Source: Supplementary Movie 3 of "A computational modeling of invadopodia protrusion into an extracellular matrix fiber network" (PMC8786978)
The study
The authors build a 3D computer model of a cancer cell pushing invadopodia (actin-rich membrane protrusions) into a network of matrix fibres. They compare it with live imaging of MDA-MB-231 human breast carcinoma cells cultured in 3D collagen I gel in a microfluidic device.

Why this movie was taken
It is the control case of the live-cell experiment; a companion movie shows cells given a blocking antibody against the matrix-degrading enzyme MT1-MMP. The paper's control cells received IgG. Cells express GFP (green); the collagen I matrix is white. Single panel, confocal time-lapse, stated to cover 1.5 h. Scale bar 30 µm. A clock (days, hours:minutes:seconds) is printed at lower left; it reads 2 min 32 s in the first usable frame but zero in the last, so the clip may return to its starting time point at the end. Some frames are repeats. The yellow bar at lower right is not explained.

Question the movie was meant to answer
How, if at all, do the cells and their protrusions move and change shape in the collagen matrix over time?

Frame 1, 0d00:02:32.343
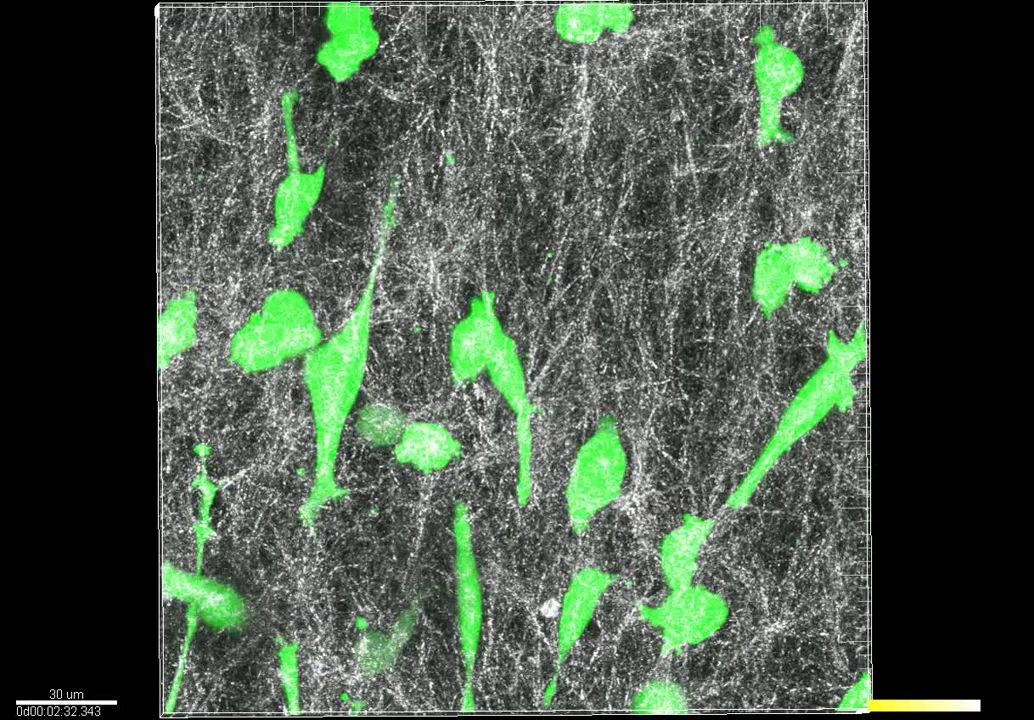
These MDA-MB-231 breast carcinoma cells sit inside a collagen I gel, a fibrous mesh they must grip, pull on, squeeze through or cut. In such cells, actin polymerisation pushes protrusions out between fibres, integrins anchor them, and actomyosin contraction pulls the fibres in and draws the body forward. Invadopodia add proteolysis: MT1-MMP at the protrusion membrane cleaves collagen and widens the path. These control cells should keep MT1-MMP active, so the movie sets the baseline for protrusion and movement against which the antibody-blocked cells are judged. GFP shows cell shape but marks neither actin nor MT1-MMP, so a thin process cannot be called an invadopodium from shape alone.

The population is already embedded and mixed in form. Many cells are spindle-shaped, with processes tens of micrometres long, some ending in small branched tips that probably grip or probe fibres. Others are rounded or lobed, perhaps weakly polarised, contracted or touching a neighbour. Most spindles share roughly one axis, and it is the axis of the gel: about 70% of the fibre signal lies within 30° of it, against one third for a random mesh, which fits contact guidance. The long oblique cell is the exception, lying some 35° off it. Collagen looks denser beside the plump oval cell and between the tip of the long oblique cell and the neighbouring pair, as expected if cells pull fibres in, though one frame cannot separate traction from uneven gel.

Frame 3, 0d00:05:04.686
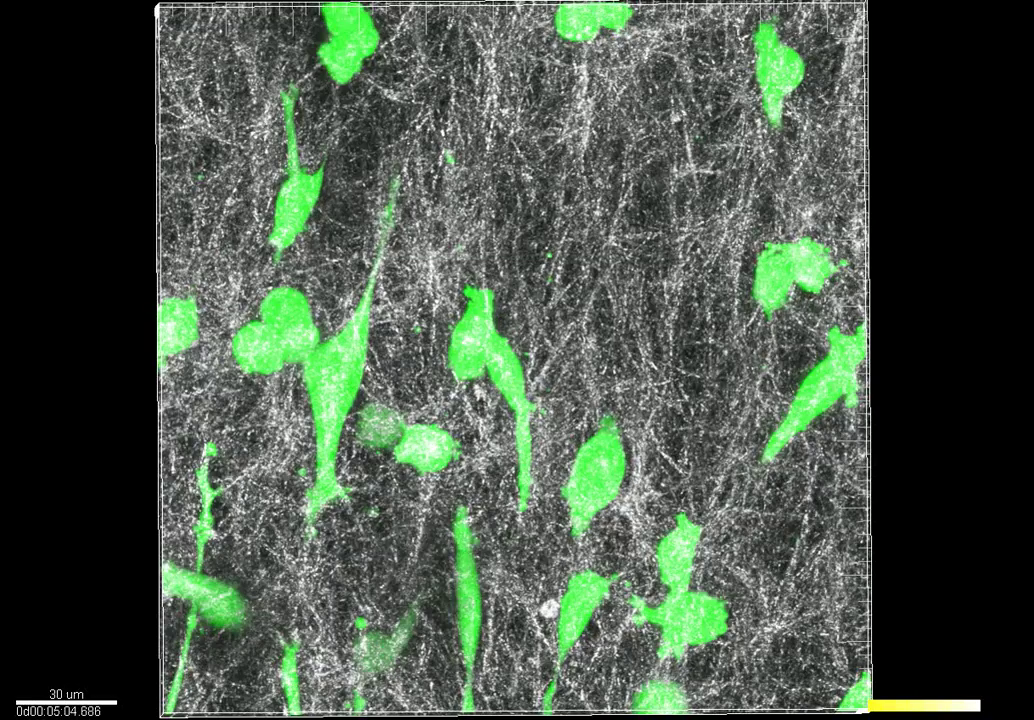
The long oblique cell has let go at its lower end and is pulling its tail in. Its tip draws back about 17 µm along the cell's own axis while the opposite, forked end stays put and the body thickens, so this is shortening more than travel. Roughly 7 µm/min by the clock is fast, which suggests adhesions failed under actomyosin tension and the process recoiled, probably with continued contraction. In deformable fibre matrices, such adhesion failure can release stored stretch as a visible matrix recoil (PMC6414652). Here the bright strand joining the tip to its neighbour fades, but fibres around the vacated tip shift by well under 1 µm, so most of the visible recoil is in the cell. The neighbour's nearest corner also becomes less drawn out toward it, possibly because a shared fibre bridge slackened.

The upper-right cell similarly loses its splayed foot: its lower end draws up by about 5 µm while its upper end bulges outward by 2 to 3 µm, as if cytoplasm moved that way. Growth happens alongside: the lower cell of the touching pair extends a short, branched process a few micrometres sideways, probably by actin polymerisation. Most other spindles keep their length and place, so their anchors hold. The lobed cell beside the large spindle now shows distinct rounded lobes, perhaps separate touching cells. None of this reveals matrix cutting.

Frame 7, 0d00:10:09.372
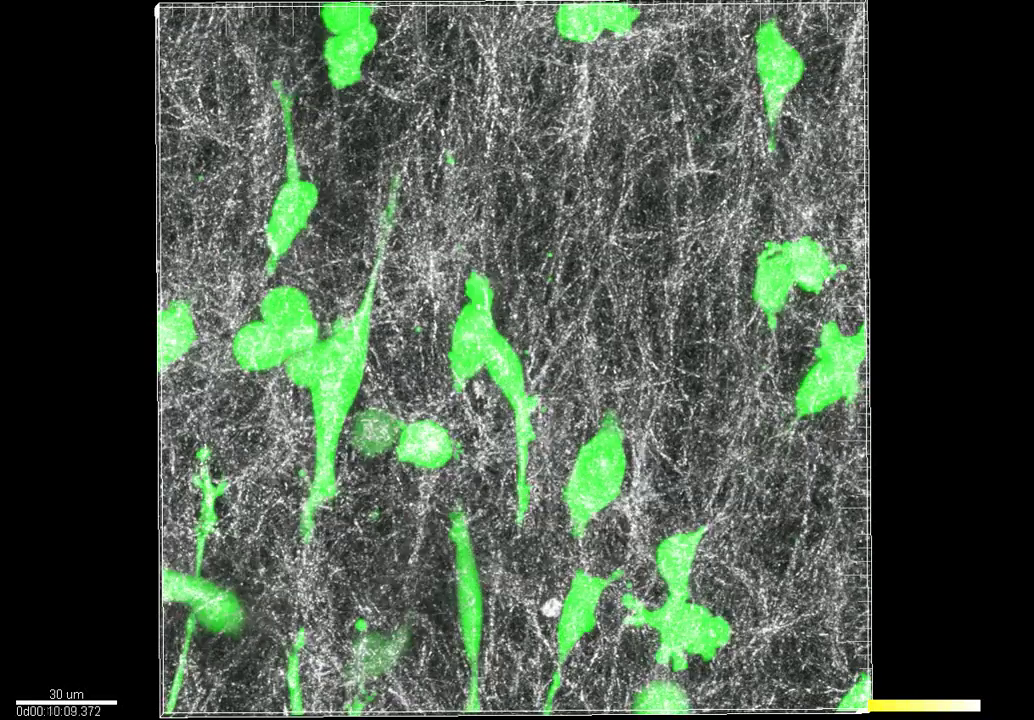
The long oblique cell finishes hauling in its tail, and the pace suggests how. The lower tip retreats about 11 µm in the first two and a half minutes but only about 5 µm in the next, leaving a stubby body on its still-anchored forked end. That slowing fits stored tension being spent after adhesions failed, with slower actomyosin contraction probably finishing the job.

Other cells rebuild protrusions. The upper-right cell, which had just lost its foot, pushes a process back to about its former reach within two and a half minutes, but it is thin and dim by 10 minutes and may not be firmly held. The central cell lengthens a few micrometres at both ends, the upper-left spindle gains about 3 µm at each end, and the upper cell of the touching pair draws a blunt end into a point along nearby fibres, perhaps pulling on them. The large spindle loses its side-branches and keeps a narrow tail.

Regrowth within minutes suggests rapid actin turnover. No lasting track is visible at these tips, which says little about MT1-MMP: in this cell line in 3D collagen, cleavage concentrates just ahead of the nucleus and is minimal at the cell front (PMC6015082).

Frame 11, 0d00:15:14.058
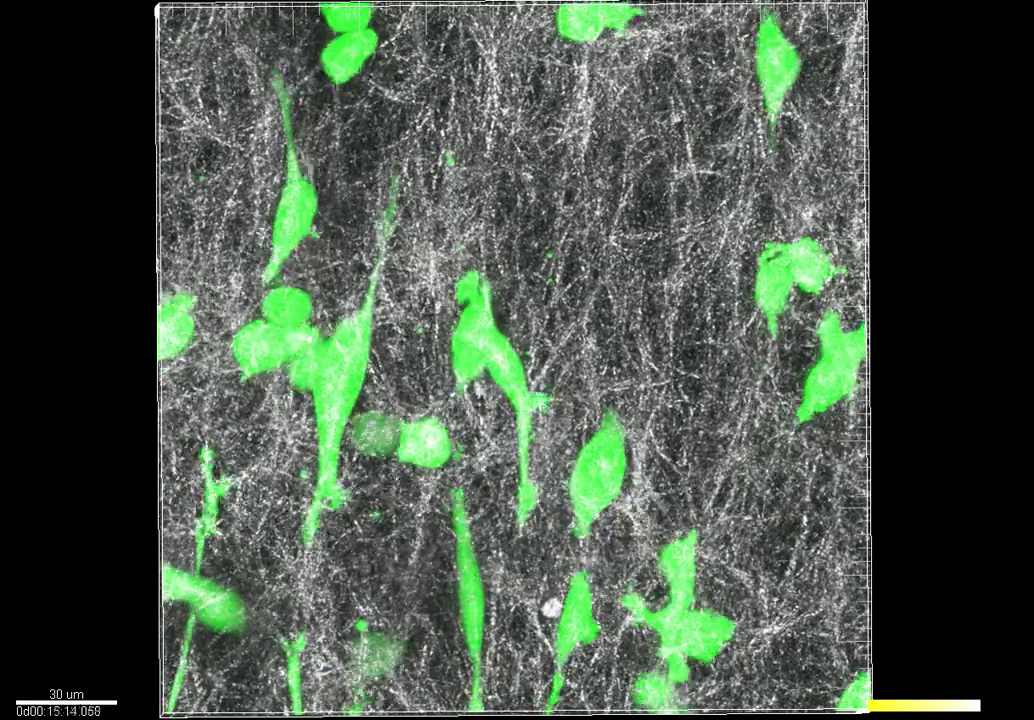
Protrusions along the shared fibre axis mostly gain in this interval, while several sideways ones are lost. The slender spindle below the central cell grows its upper tip about 6 µm, steadily over five minutes, or a little over 1 µm/min. That pace fits actin-driven pseudopod extension, far slower than the earlier recoil, and several times faster than invadopodia elongate along collagen in this cell line (about 0.15 µm/min on a thin collagen layer; PMC6814785). The upper-left spindle lengthens both ends, its lower process reaching the lobed cell by about 15 minutes. The slender spindle's small neighbour withdraws its thin sideways process and ends up pointing along the axis, perhaps because that contact never matured into a firm adhesion; in fibrosarcoma cells, adhesions aligned with fibres last longer (PMC5662575).

The pointed end on the touching pair's upper cell was short-lived too: it collapses, then a broad column replaces it. The upper-right cell's regrown process thins and dims while its opposite end advances about 3 µm.

The long oblique cell has stopped shortening; its lower tip holds and one upper prong lengthens slightly, suggesting new anchorage. The large spindle and central cell enlarge side-branches, so off-axis probing continues. No clear collagen path opens.

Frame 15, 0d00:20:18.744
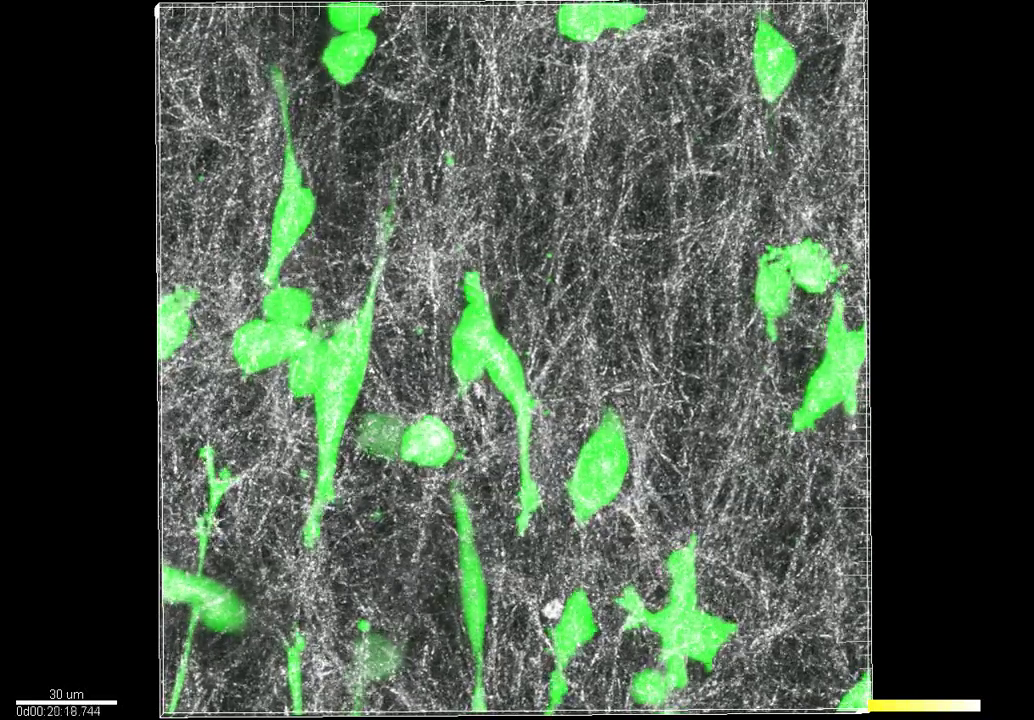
The long oblique cell re-extends, indicating that its earlier recoil did not end its ability to protrude. Its upper prong grows steadily by about 5 µm, roughly 1 µm/min, consistent with actin-driven extension. The lower tip also regains about 3 µm and a second downward prong appears, so the cell is spreading at both ends rather than travelling.

Other protrusions fail. The large spindle and central cell both lose the side-branches they had just enlarged, while their long axial processes persist. This strengthens the case for selective stabilisation along the fibre axis, probably through firmer adhesion. Axial alignment does not guarantee survival, though: the small spindle draws its upper end in by about 5 µm while its lower process thickens, possibly shifting cytoplasm that way. The upper-right cell also loses its lower process and becomes more compact.

The touching pair's upper cell narrows its broad column to a point again, another cycle of remodelling. The collagen shows no clear new track, so MT1-MMP's contribution remains unresolved.

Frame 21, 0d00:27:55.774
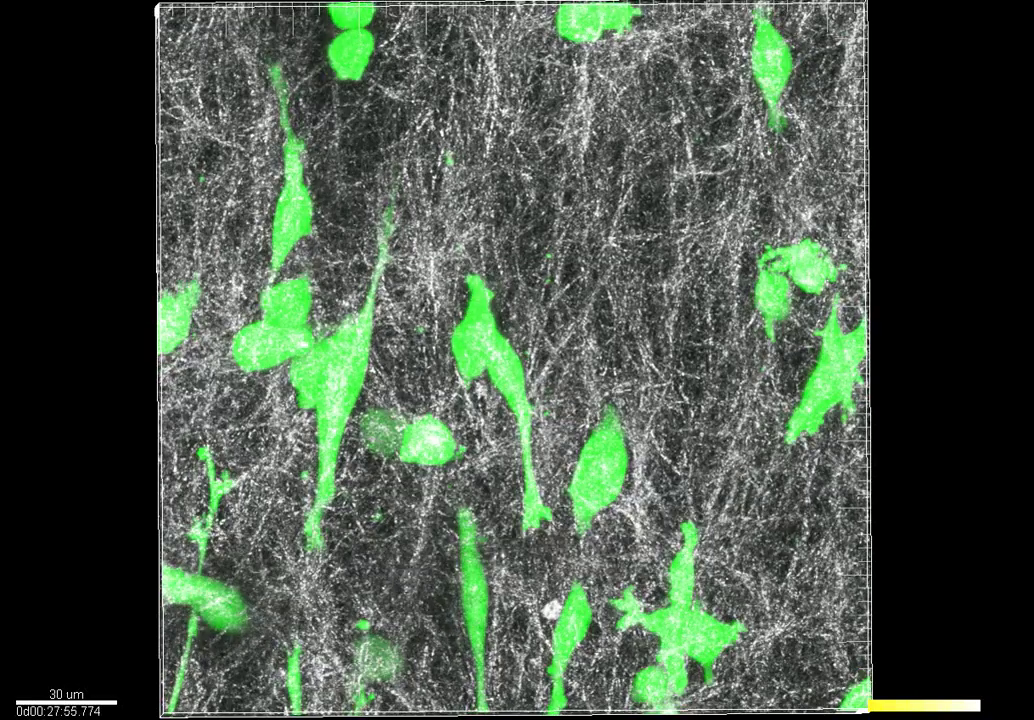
The cells keep recycling protrusions at established sites. The upper-right cell again extends a process where the last one disappeared, mostly after 23 minutes and about 8 µm overall. A faint slot bordered by bright fibres is visible there before the new process enters it, so repeated growth may reflect an easy gap between fibres as well as retained polarity. The slender spindle withdraws its upper tip about 7 µm in two steps, undoing its earlier growth, as if successive anchors slipped under tension. Preference for the fibre axis is therefore only a bias.

The central cell draws in its broad upper end by about 4 µm, while its lower tip changes from a point to a splayed foot with a sideways branch and its shaft stays put, perhaps seeking new grip. The touching pair's upper cell draws its column into a thinner process about 4 µm longer. The long oblique cell advances its lower tip by a similar amount while its upper end holds, so it is still stretching. In the upper-left spindle, the lower end thins and draws in while the neck above thickens, perhaps as contraction shifts cytoplasm upward.

Whether the slot was a natural pore or one the cell had widened cannot be told, and no other path opens along these processes.

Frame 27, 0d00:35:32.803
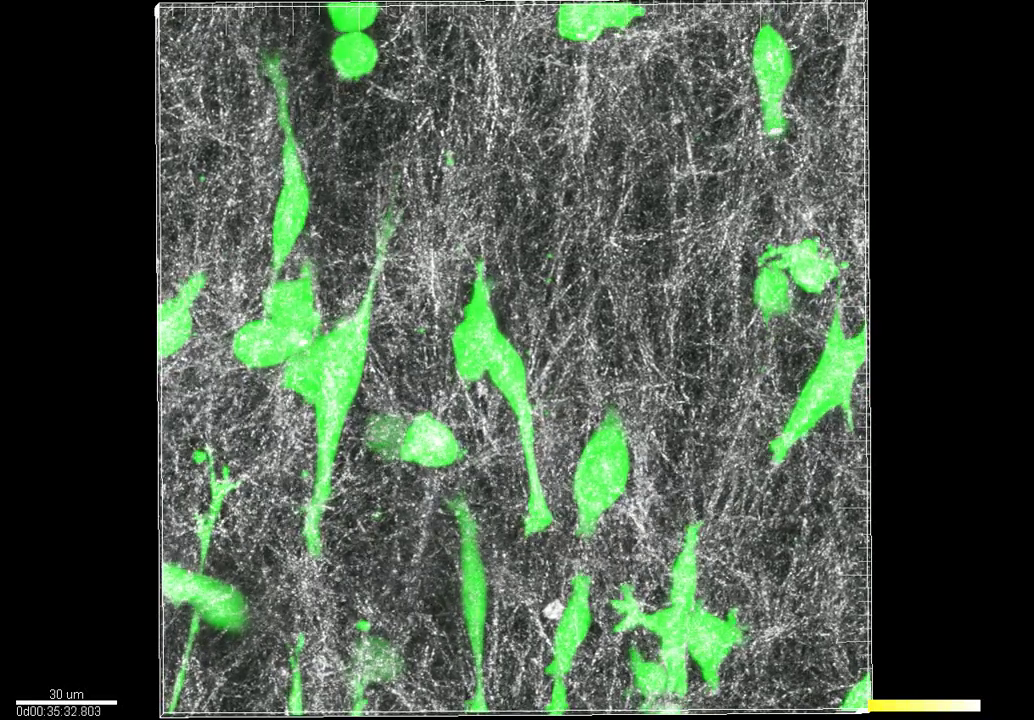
The upper-right cell now behaves as though it has a front and a rear. Its regrown lower process thickens into a blunt foot while the opposite tip withdraws 4 to 5 µm, mostly in the last five minutes. That strengthens the case for retained polarity, with actomyosin contraction probably pulling the rear toward a firmer grip. Collagen brightens at the foot, possibly fibres gathered there.

The long oblique cell keeps stretching: its lower tip advances another 6 µm, about 4 µm of it in the first two and a half minutes (1.7 µm/min) and the rest slowly, retaking ground lost in the recoil while its body slims and its forked end stays anchored.

Below it, the touching pair becomes a branched group. A round cell at the lower edge flattens against the pair and sends a process of its own upward, a cleft opens between the pair's two lower arms, and the axial process grows and then shrinks. Spreading by a previously round cell suggests it has only now found grip.

The central cell sharpens its blunt upper end into a thin process about 4 µm longer, and its splayed foot becomes more compact. The small spindle's upper tip first draws back, then regrows past its start, and the slender spindle also re-extends. One cell at the upper edge rounds up, perhaps from lost adhesion or cortical contraction; division cannot be inferred.

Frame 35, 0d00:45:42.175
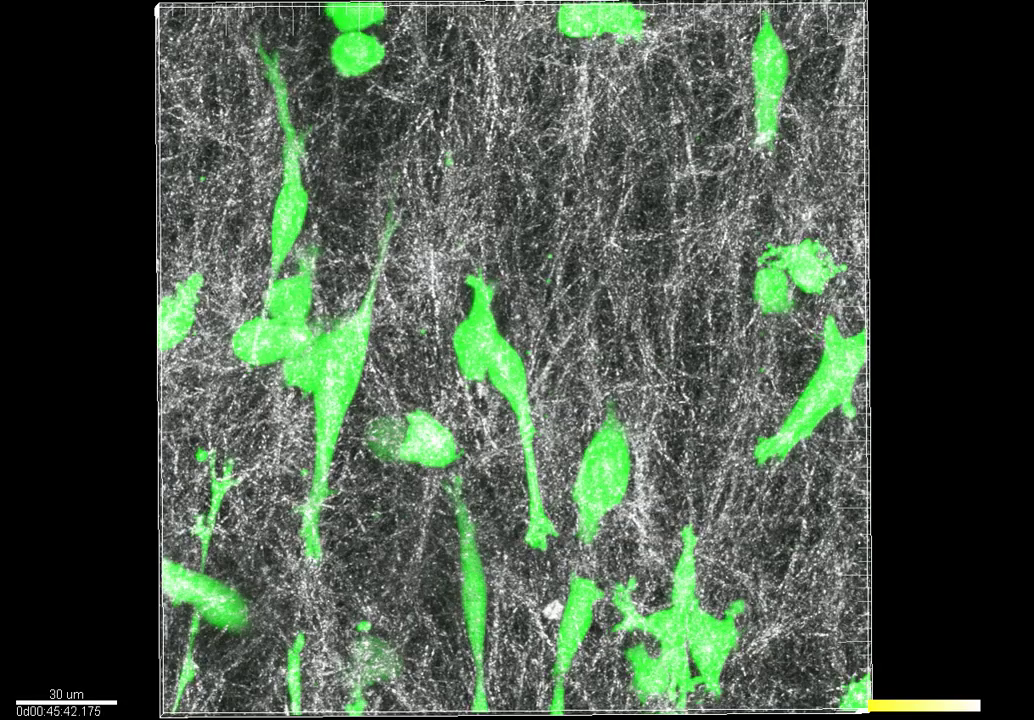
The long oblique cell broadens its front without yet moving its rear. Its lower tip spreads into a toothed foot and advances about 4 µm, while the upper prong becomes blunt, mostly between 38 and 41 minutes, and the side prong shrinks to a knob. Loss of these thin processes as the foot broadens may mean that weaker rear attachments are being pulled in, but the far end of the cell holds its place, so it is still stretching rather than travelling.

The upper-right cell advances its foot about 3 µm but also re-extends its opposite tip by a similar amount after 41 minutes, so the front-rear polarity I proposed is weaker than I thought. The slender and upper-left spindles each lengthen an upper process by about 5 µm along the fibre axis; for the upper-left spindle this adds to steady gains since the start. The branched group's right-hand cell pushes out a side arm. The central cell loses its fine upper point yet pushes its foot about 4 µm farther, and the small spindle broadens at its upper end as its lower part narrows, probably shifting cytoplasm upward.

No cleared collagen track appears, so MT1-MMP's contribution remains unresolved.

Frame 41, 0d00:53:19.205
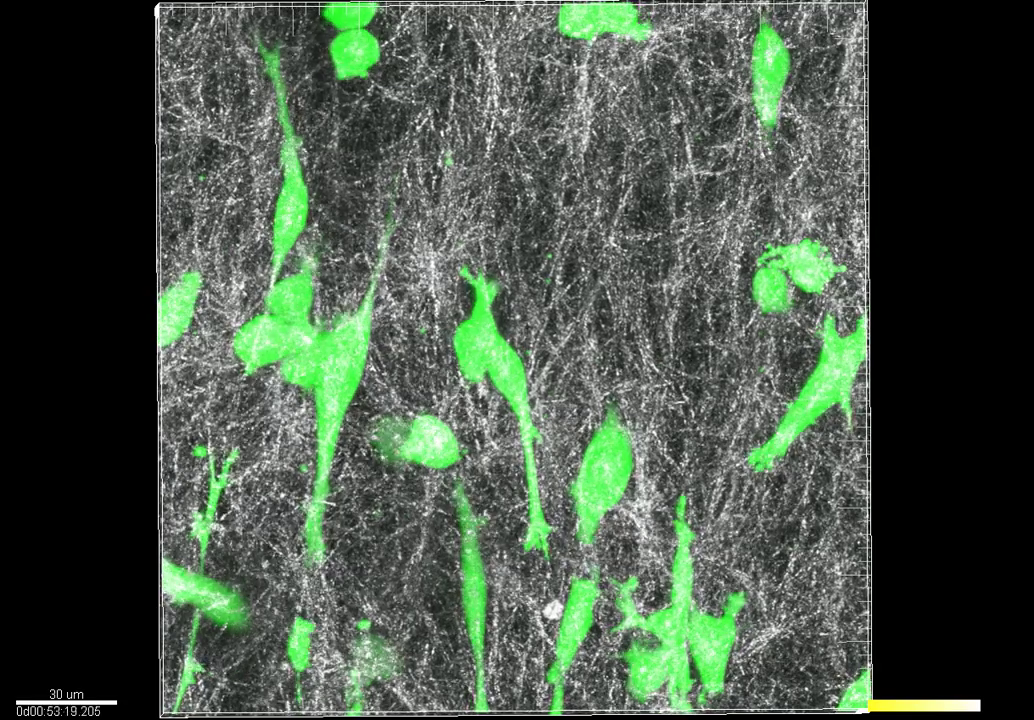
Protrusion now shifts into cells that had been quieter. In the branched group below the long oblique cell, the axial process grows about 8 µm in 7.6 minutes and slims as it lengthens. That is just over 1 µm/min, again consistent with actin-driven extension, and its bright neighbour's side arm also extends.

A small cell at the lower edge changes abruptly after 48 minutes. It pulls its lower end in from the edge and swells into rounded lobes by 50:46, then becomes short and plump by 53:19, trailing a thin tail while its upper end sits about 4 µm farther up. Rounded lobes appearing this fast look like blebs, where cortical contraction drives cytoplasm into weakly held membrane, so the upward shift is probably pressure-driven rather than an actin-led step.

The upper-right cell loses its foot again and shortens from below by about 4 µm, so its grip there was not lasting. The central cell sends out a fine fork at its upper end, restoring what it had lost.

The long oblique cell's foot gains only about 2 µm, while its forked end still holds and its side knob becomes a thin spike. No cleared collagen track appears.

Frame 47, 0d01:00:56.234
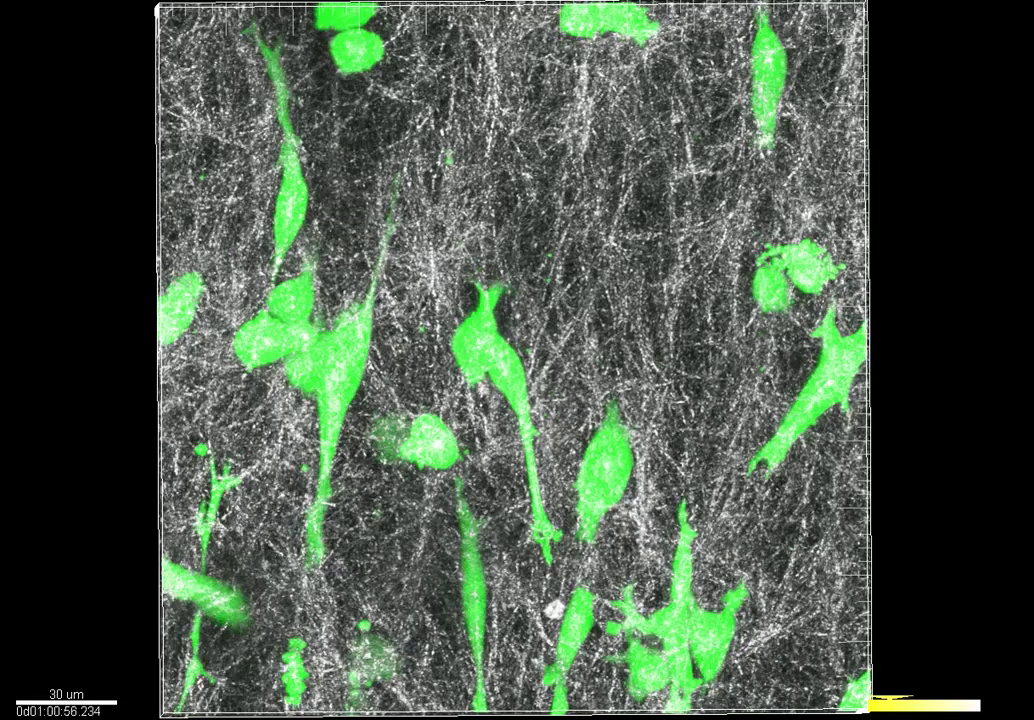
Most cells are still trading protrusions, but one is making lasting ground. The upper-left spindle's forked upper process advances about 7 µm, near 1 µm/min, along the fibres while its body stays where it was. The slender spindle, in contrast, withdraws its upper tip by about 5 µm by 58 minutes and then regrows it.

The central cell withdraws the long prong of its new upper fork by about 55:51, while its lower foot opens into a lacy, branched end and its tip advances about 2 µm. The foot may be wrapping around fibres, probing for grip before a single process dominates. The upper-right cell rebuilds its lower process by 3 to 5 µm, a third regrowth at that end. This supports a persistent preferred site, though its opposite tip also lengthens. The long oblique cell withdraws its side spike as its upper prong lengthens and branches and its foot splits, so it remains anchored or probing at both ends.

The small lower-edge cell draws in both its upper end and tail, becoming compact and knobbly. Its upward push was not sustained; lobes that rearrange at every time point support blebbing, but death cannot be inferred. The branched group adds a short side process. No cleared collagen track appears.

